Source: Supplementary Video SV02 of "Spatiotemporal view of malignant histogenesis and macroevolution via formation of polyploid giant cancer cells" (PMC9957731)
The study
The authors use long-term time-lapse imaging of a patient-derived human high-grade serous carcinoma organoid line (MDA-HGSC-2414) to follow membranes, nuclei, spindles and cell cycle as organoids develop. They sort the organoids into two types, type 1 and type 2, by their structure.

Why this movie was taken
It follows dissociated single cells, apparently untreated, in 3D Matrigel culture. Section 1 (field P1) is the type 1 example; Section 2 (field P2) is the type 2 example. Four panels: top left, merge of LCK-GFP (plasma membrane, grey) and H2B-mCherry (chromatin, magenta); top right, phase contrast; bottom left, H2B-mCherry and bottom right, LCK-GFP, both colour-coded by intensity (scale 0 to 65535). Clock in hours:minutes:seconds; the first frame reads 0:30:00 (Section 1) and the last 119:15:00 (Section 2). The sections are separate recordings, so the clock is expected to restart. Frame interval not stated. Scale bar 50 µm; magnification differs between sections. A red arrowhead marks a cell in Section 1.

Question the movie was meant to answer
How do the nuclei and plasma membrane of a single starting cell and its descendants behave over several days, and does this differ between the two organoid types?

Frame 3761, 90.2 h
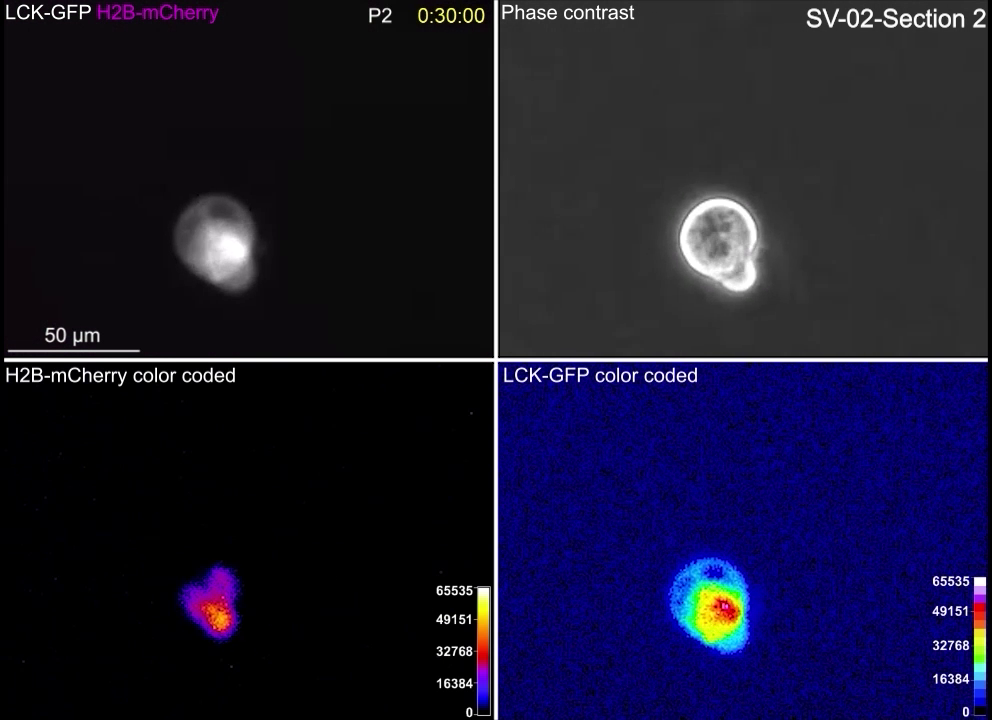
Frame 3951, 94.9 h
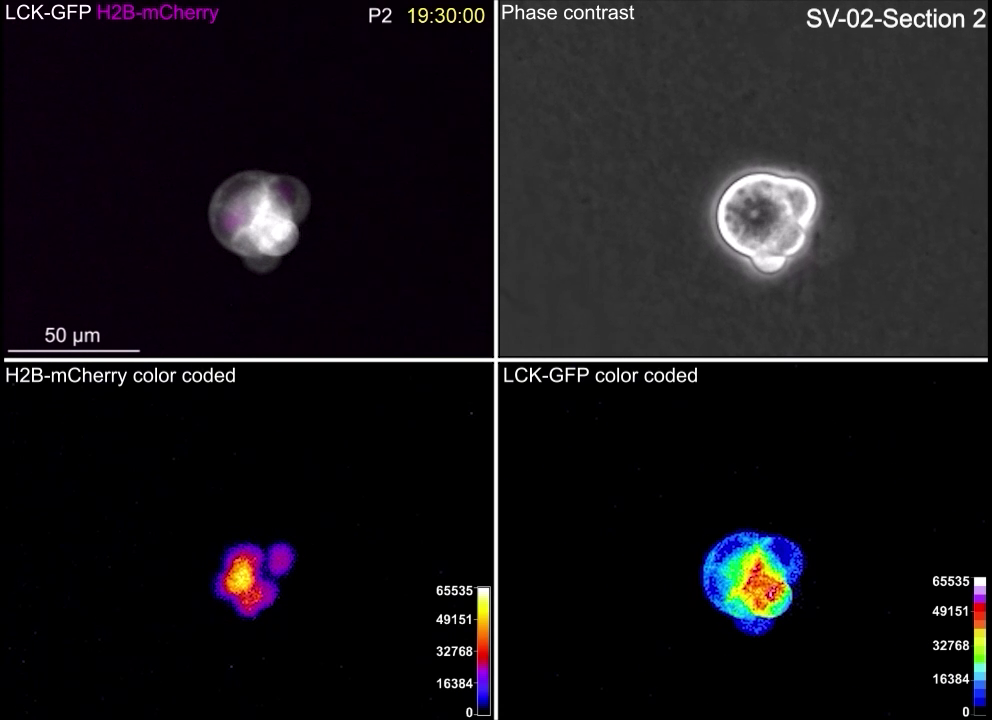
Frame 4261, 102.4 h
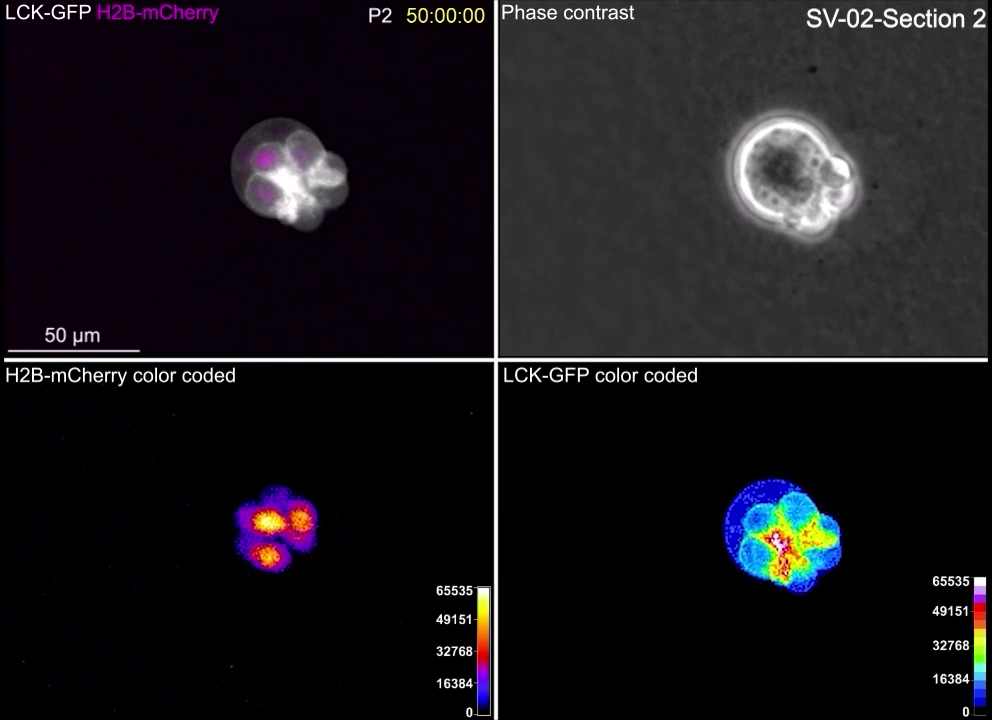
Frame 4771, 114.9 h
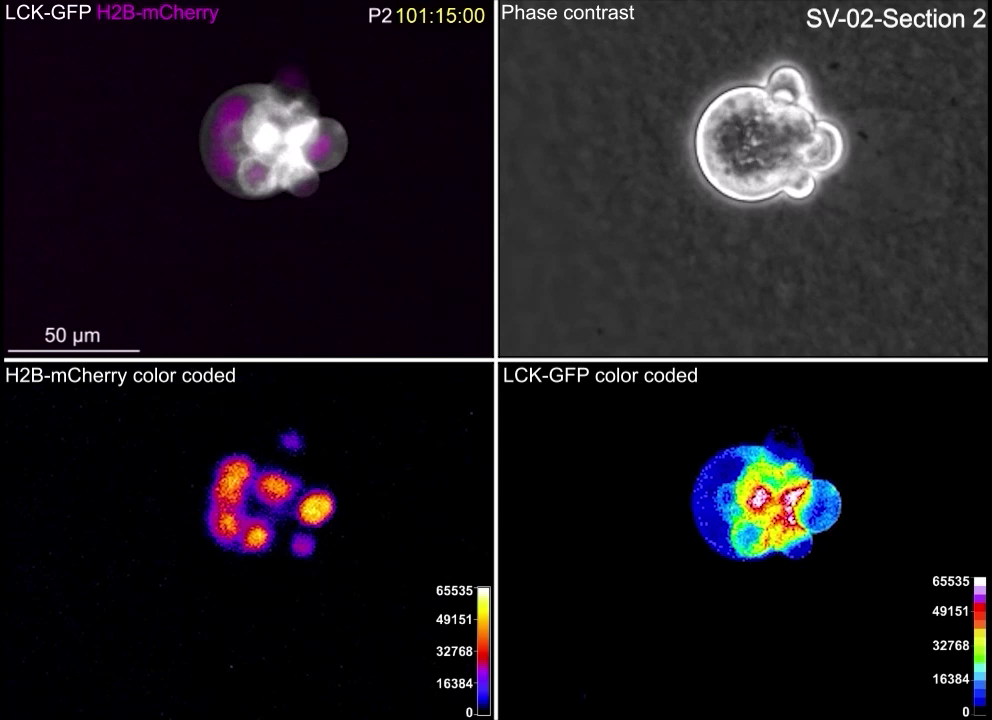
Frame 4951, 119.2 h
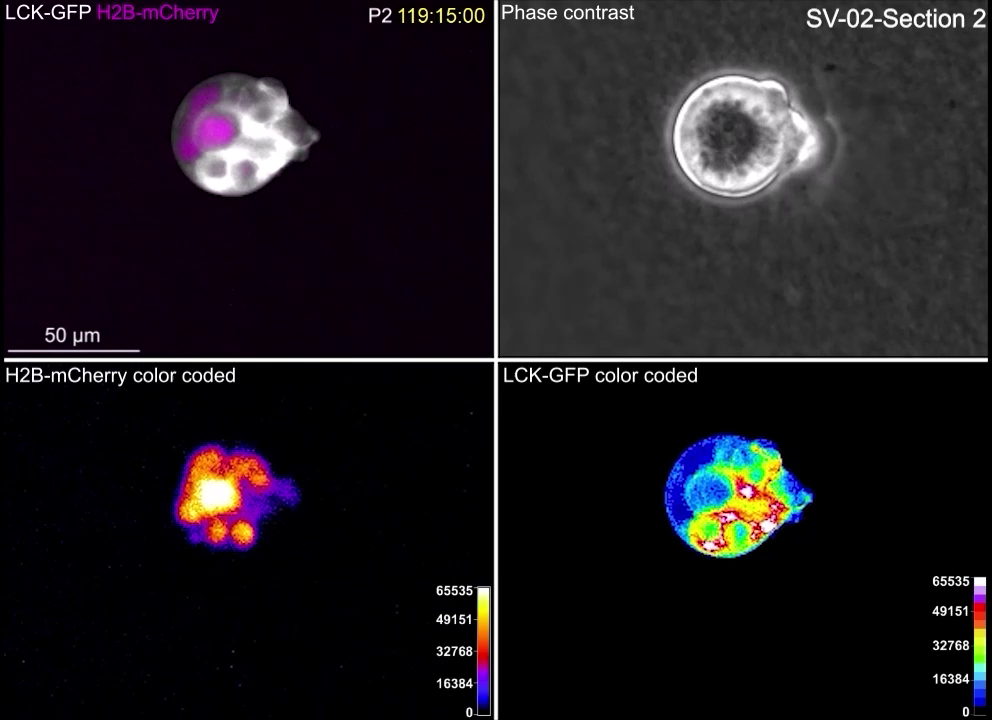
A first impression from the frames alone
The pale dome appears to go through one shared mitosis involving several nuclei. Seen: LCK-GFP spreads across the whole dome, a large branched H2B mass forms at 76:00 and breaks into several bodies at 77:00. By 78:00 separate nuclei are spread out and the dome is pale again. No membrane partition is resolved between the dome nuclei afterwards. Inference: the dome may be one multinucleate or polyploid cell whose chromatin condenses together and segregates on a multipolar or shared spindle. That would make one syncytium-like cell a lasting part of a tumour organoid, rather than a dying by-product. Several pale cells dividing in synchrony, with unresolved thin membranes between them, is the main alternative.

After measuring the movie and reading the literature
Giant cell's mitosis, already in the paper
In one tumour organoid, chromatin in a large cell gathered into one branched mass and came apart into several pieces without a visible division of the pale part, an event the source paper already shows and labels as a giant chromosome assembly.

The decisive tests cannot be made on this movie: it has no spindle marker, no test of shared cytoplasm and no depth information. What follows is one event in one organoid.

The event is there. Between 75:15 and 78:00 on the second-period clock, chromatin in the large outline gathers into one bright branched body, is in about five bodies an hour later, and ends as separate rounded nuclei. Two or three lie in the pale zone, where no membrane was resolved between them. The membrane marker rises in that zone from 0.27 to 0.72 of the organoid mean and returns to 0.26, while its total varies by 7% or less.

Several checks narrow this. The marker also rises in six other episodes without such a mass, so that part is not specific. The mass holds 54% of the H2B signal at one threshold but 30% at a stricter one, no more than overlapping interphase nuclei earlier. Its shape, brightness and break-up are therefore the evidence, not its share. The outline turns or changes shape, and the source shows planes Z5, Z1 and Z2 for this organoid, so the pale zone is not a tracked compartment. Walled internal cells were present beforehand.

The best reading is mitosis of a polyploid host cell (about 85%), probably multipolar and without division of the pale part (about 65%). One SV03 cell, the authors' own example, shows the chromatin sequence twice; even GFP was measured cleanly in one of three of its events, with weak recovery. Whether separate nuclei were pooled into the mass, as the first reader suggests, is undecided (about 40%). Synchronous division of several thin-walled cells remains possible (about 15%).

It is not new. Fig. 2B panel j is this moment and is labelled 'giant chromosome assembly at metaphase in the host PGCC'; the S1B legend repeats it, although the S1B image could not be opened. The paper defines multipolar endomitosis, shows it with a cell-cycle reporter, shows multipolar spindles in other type 2 cells, and presents giant cells as viable contributors to growth. Giant-cell multipolar mitosis was described earlier in drug-treated ovarian cancer cells.

What is left is the transient spread of LCK-GFP, absent from the source text read. With one event here, one measured elsewhere and six non-specific rises, it is a weak lead and probably ordinary mitotic redistribution.

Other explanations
(a) Synchronous division of several pale cells with thin unresolved walls: about 15%. For: internal walled cells before the event, widefield overlap, and the >0.5 component no larger than overlapping interphase nuclei. Against: one branched body, where single internal cells at 36:30 and 92:15 gave compact plates (2 of 2 noted).
(b) Partial cellularization, some products becoming separate cells: about 40%, compatible with the best explanation. For: rounded cells at 78:00-81:30.
(c) Internal cells lose their membranes and join the host first: about 30%, compatible. For: rings at 74:15 are unresolved at 76:00-77:00, and the paper shows decellularization elsewhere. Against: the GFP haze or rotation could hide rings.
(d) Rotation or plane change as the whole explanation: about 7%; as a contributor to the GFP change: about 40%. For: limits 3-5. Against: coincident condensation and splitting.
(e) Death: under 3%; H2B total rises to 2884 by 82.5 h and the dome is still there at 119 h.

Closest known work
Nearest: PMC9957731 (source, opened), same event and same class. PMC5177773 (opened in passages): paclitaxel-induced ovarian giant cells, multipolar mitosis 53.3% of about 100 cells; same kind of mitosis, drug-induced, no membrane marker in passages read. PMC2669054 (opened in passages): sarcoma cells become multinucleate mainly by division without cytokinesis; no shared chromatin mass in passages read. PMC7808676 (opened in passages): a membrane receptor is internalised in mitosis and returns at exit; only a loose parallel. PMC6721694 (abstract only): multipolar division of heat-induced polyploid cells. Left as new: nothing established; only the LCK-GFP measurement is not described in the source text read.

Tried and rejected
First GFP decode saturated through wrong colour-bar rows; redone and repeated with a larger crop. Fixed-threshold blob counts stayed at 6-8 around the event and could not show splitting. GFP rise as a marker of dome mitosis: rejected, 6 of 7 episodes lack the giant mass. 54% as proof of one mass: withdrawn, threshold-dependent. An unreported syncytium: rejected, Fig. 2B j. Evenness in SV03 at 36 h and 114 h: masks failed. Supplementary images could not be viewed.

